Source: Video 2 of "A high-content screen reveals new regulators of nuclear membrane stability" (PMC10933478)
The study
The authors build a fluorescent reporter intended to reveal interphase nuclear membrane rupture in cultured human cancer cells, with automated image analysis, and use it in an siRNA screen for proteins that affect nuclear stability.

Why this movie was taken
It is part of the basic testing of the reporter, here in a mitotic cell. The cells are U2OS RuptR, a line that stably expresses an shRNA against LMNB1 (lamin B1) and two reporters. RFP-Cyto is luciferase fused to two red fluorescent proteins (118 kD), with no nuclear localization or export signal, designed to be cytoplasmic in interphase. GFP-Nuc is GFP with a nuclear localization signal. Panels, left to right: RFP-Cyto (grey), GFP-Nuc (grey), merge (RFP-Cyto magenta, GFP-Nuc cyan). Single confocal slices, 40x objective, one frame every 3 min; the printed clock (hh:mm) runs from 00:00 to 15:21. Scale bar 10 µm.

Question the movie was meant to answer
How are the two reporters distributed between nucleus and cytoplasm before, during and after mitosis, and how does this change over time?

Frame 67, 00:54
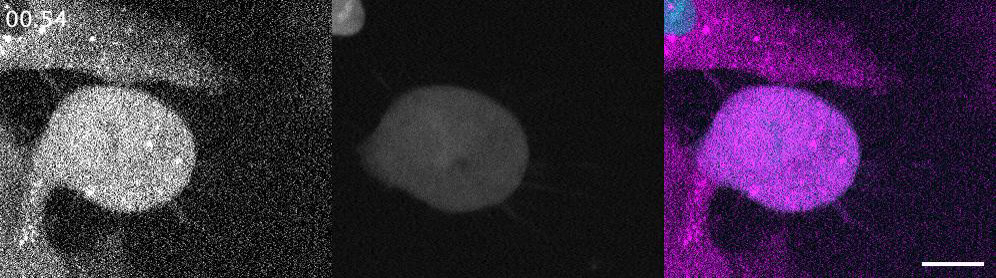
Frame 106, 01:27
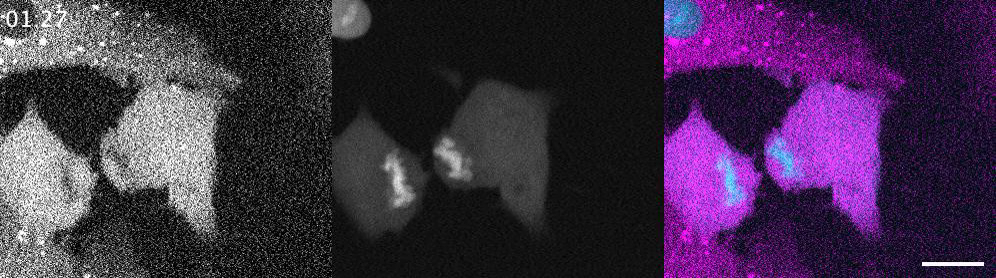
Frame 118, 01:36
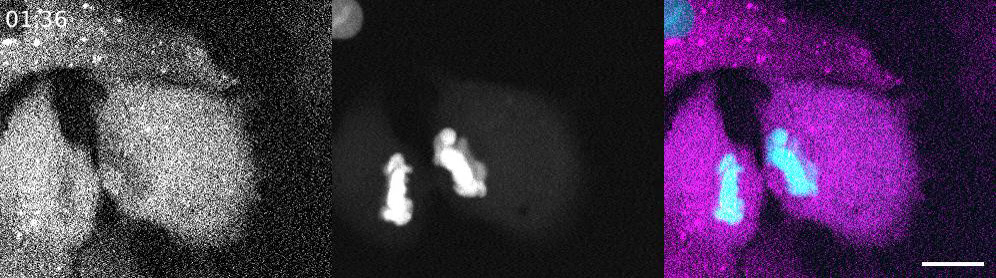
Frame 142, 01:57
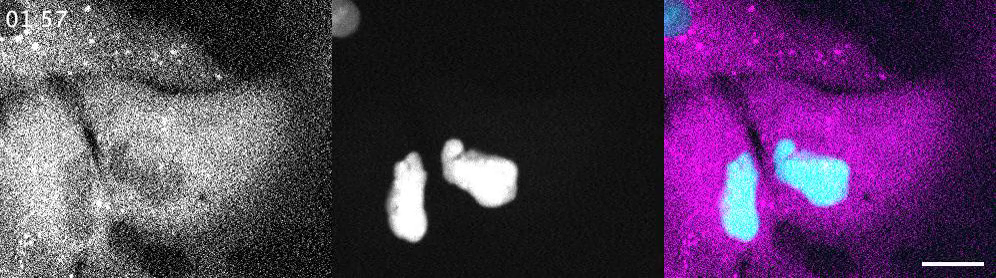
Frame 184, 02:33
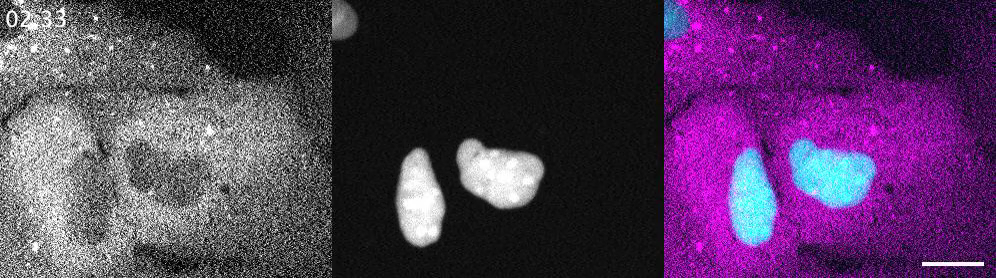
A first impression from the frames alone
RFP-Cyto exclusion goes through three phases: weak on the plate, deeper at anaphase before import, then partly lost as the nuclei inflate. Seen: RFP-Cyto is about 10% lower on the metaphase band, falls to about two-thirds of cytoplasm by 01:18 while GFP-Nuc there is almost unchanged, rises to about 80% at 01:42-01:45 after import has started, then falls again. At 00:36-00:45 the same protein had freely filled the chromosome region. Known: Ki-67-dependent chromosome clustering in late mitosis excludes large cytoplasmic components. Inference: the 118 kD protein is squeezed out first without a membrane, then a fraction enters during decondensation before the envelope is fully sealed, which would set the size of the trapped pool. Reduced lamin B1 might prolong that window. Cytoplasm overlying thin new nuclei is the main alternative.

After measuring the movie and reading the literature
Dividing chromosomes push out a large cytoplasmic protein
In one dividing cell, a large protein meant to stay in the cytoplasm is depleted from the metaphase plate and more strongly from both separating chromosome masses, but its apparent partial return minutes later is clear in only one of the two new nuclei and may just be cytoplasm seen above and below a thin nucleus.

What could not be tested comes first. This is one dividing cell in one optical slice, with no depth information, DNA or pore marker, and no control cell. None of the paper's other five movies shows a division in the frames viewed. The cause of everything below is untested.

When a cell divides, its chromosomes have no membrane around them, yet not everything dissolved in the cell mixes freely with them. A 118 kD cytoplasmic reporter is about 16-22% lower along the metaphase plate (5 of 5 timepoints), and 40-43% lower in the middle of both separating masses at 01:18 (2 of 2 sisters). Core ratios agree, 0.61 and 0.63. The steep rise of the nuclear reporter comes later, at 01:27, but that reporter was not unchanged as first written: its peak over chromatin had already gone from about 1.25 to about 1.5. Both signals sharpen together, so a better edge-on view explains part of the deepening. Profile fits put each sister's summed deficit above that of the whole plate (5.3-8.1 against 2.7-5.2 square micrometres), but direct summation gives only 3.2-6.0, so that stronger statement is not secure.

The reported return is clear in one of two sisters. The left core goes from 0.61-0.66 to 0.80-0.83 and back to 0.64; the right changes by about a tenth and is noisy before 01:33. Overlap with cytoplasm above and below a thin nucleus is favoured, at about 55%: the right cell's edge blurs from 0.7 to nearly 4 micrometres in those minutes, and a vacuole there is also partly filled early on. Several measurements go against this. The stronger rebound is in the left cell, its nuclear edge stays sharp, and the vacuole was already dark at 01:42. The summed deficit stays flat, which fits overlap and true entry equally. Entry before sealing keeps about 25-30%. Colour bleed-through is unlikely.

The paper says the reporter is not mislocalised after mitosis and plots one trace, N = 1, in Fig. S1c. It shows the later decline but neither the dip on chromosomes nor a rebound. Exclusion of large, negatively charged molecules from mitotic chromatin is known, and clustering at mitotic exit is reviewed as keeping cytoplasm out; that primary paper could not be opened. Early-anaphase chromatin is not denser than metaphase chromatin by electron microscopy, which hints at packing between chromosomes; this is inference.

Verdict: the exclusion is real in this cell and of a known kind; the re-entry phase is unproven.

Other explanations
1. True partial entry before sealing, then dilution: about 25-30%. For: rebound is several SE in the left nucleus, coincides with expansion, nuclear edge stays sharp; a flat deficit is what swelling with cytoplasm predicts; a later fall toward a floor near 0.5 fits 2-3-fold volume gain (inference from areas). Against: clear in 1 of 2 sisters; single slice cannot separate it from overlap; early-G1 non-monotone values in the left nucleus (0.57 then 0.65) show that the ratio drifts without any entry event seen.
2. Mask halo from clipped GFP: contributes to area means; the core also rises, so not the whole effect.
3. GFP bleed-through into RFP: under 5%. Regression of RFP on GFP inside nuclei is negative (-0.05 to -0.38; nucleolar exclusion of RFP could mask a positive term); a GFP-saturated nucleus in Video 1 has RFP 0.15-0.24 of cytoplasm (display scaling differs). Unsaturated GFP at the peak could not be measured.
4. Noise: unlikely for the anaphase dip (2 of 2) and left rebound; possible for the right rebound.
5. Lamin B1 loss prolonging an open window: untested, no control mitosis.
6. Clipped bright RFP pixels: small; medians and means broadly agree.

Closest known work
Nearest, opened (passages): PMC9433320. Soluble tubulin, negatively charged DsRed and meGFP, and 4/20/70 kDa negatively charged dextrans are excluded from mitotic chromatin, more with size; positively charged proteins concentrate there. Same: membrane-free exclusion; basic-tagged GFP-Nuc enriched and RFP-Cyto depleted here. Differs: the passages read do not compare metaphase with anaphase or follow nuclear reassembly; neutral DsRed tetramer was not excluded, so size alone may not explain RFP-Cyto.
PMC8786303, opened (passages): review, Ki-67-dependent clustering at mitotic exit keeps ribosomes and large components out. Same: exclusion before sealing. Differs: no 118 kD soluble reporter time course. Its primary source, PMC7666080, could not be opened; it may already contain the anaphase deepening.
PMC11346515, opened (passages): chromatin volume 140 um3 metaphase, 142-145 early anaphase, 164-196 later anaphase, 228-497 telophase; argues against simple densification.
PMC5069351, PMC8324300: abstract openings only, ESCRT-III/CHMP7 sealing.
Left as new: only the step from about 0.2 to about 0.4 depth of one 118 kD reporter from metaphase to anaphase in one cell, and an unproved rebound in one of two sisters.

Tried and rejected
Area-mean ratio as evidence of entry: clipped GFP enlarges the mask, so core ratio and summed deficit were used. Summed deficit as a test between overlap and entry: dropped, both predict a flat value. GFP profile fits from 01:36 on: clipped and diverging. Right-mass fits at 01:21-01:30: cell edge too close. Automatic mask specks away from the plate at 00:51-01:03 (ratios 1.13-1.20) are mis-segmentation, excluded from the plate range. Vacuole before 01:39: variable (0.72-1.0 at 00:42-01:06) and not linkable to the later spot with confidence. Volume-dilution test: cannot separate trapped protein from overlap.

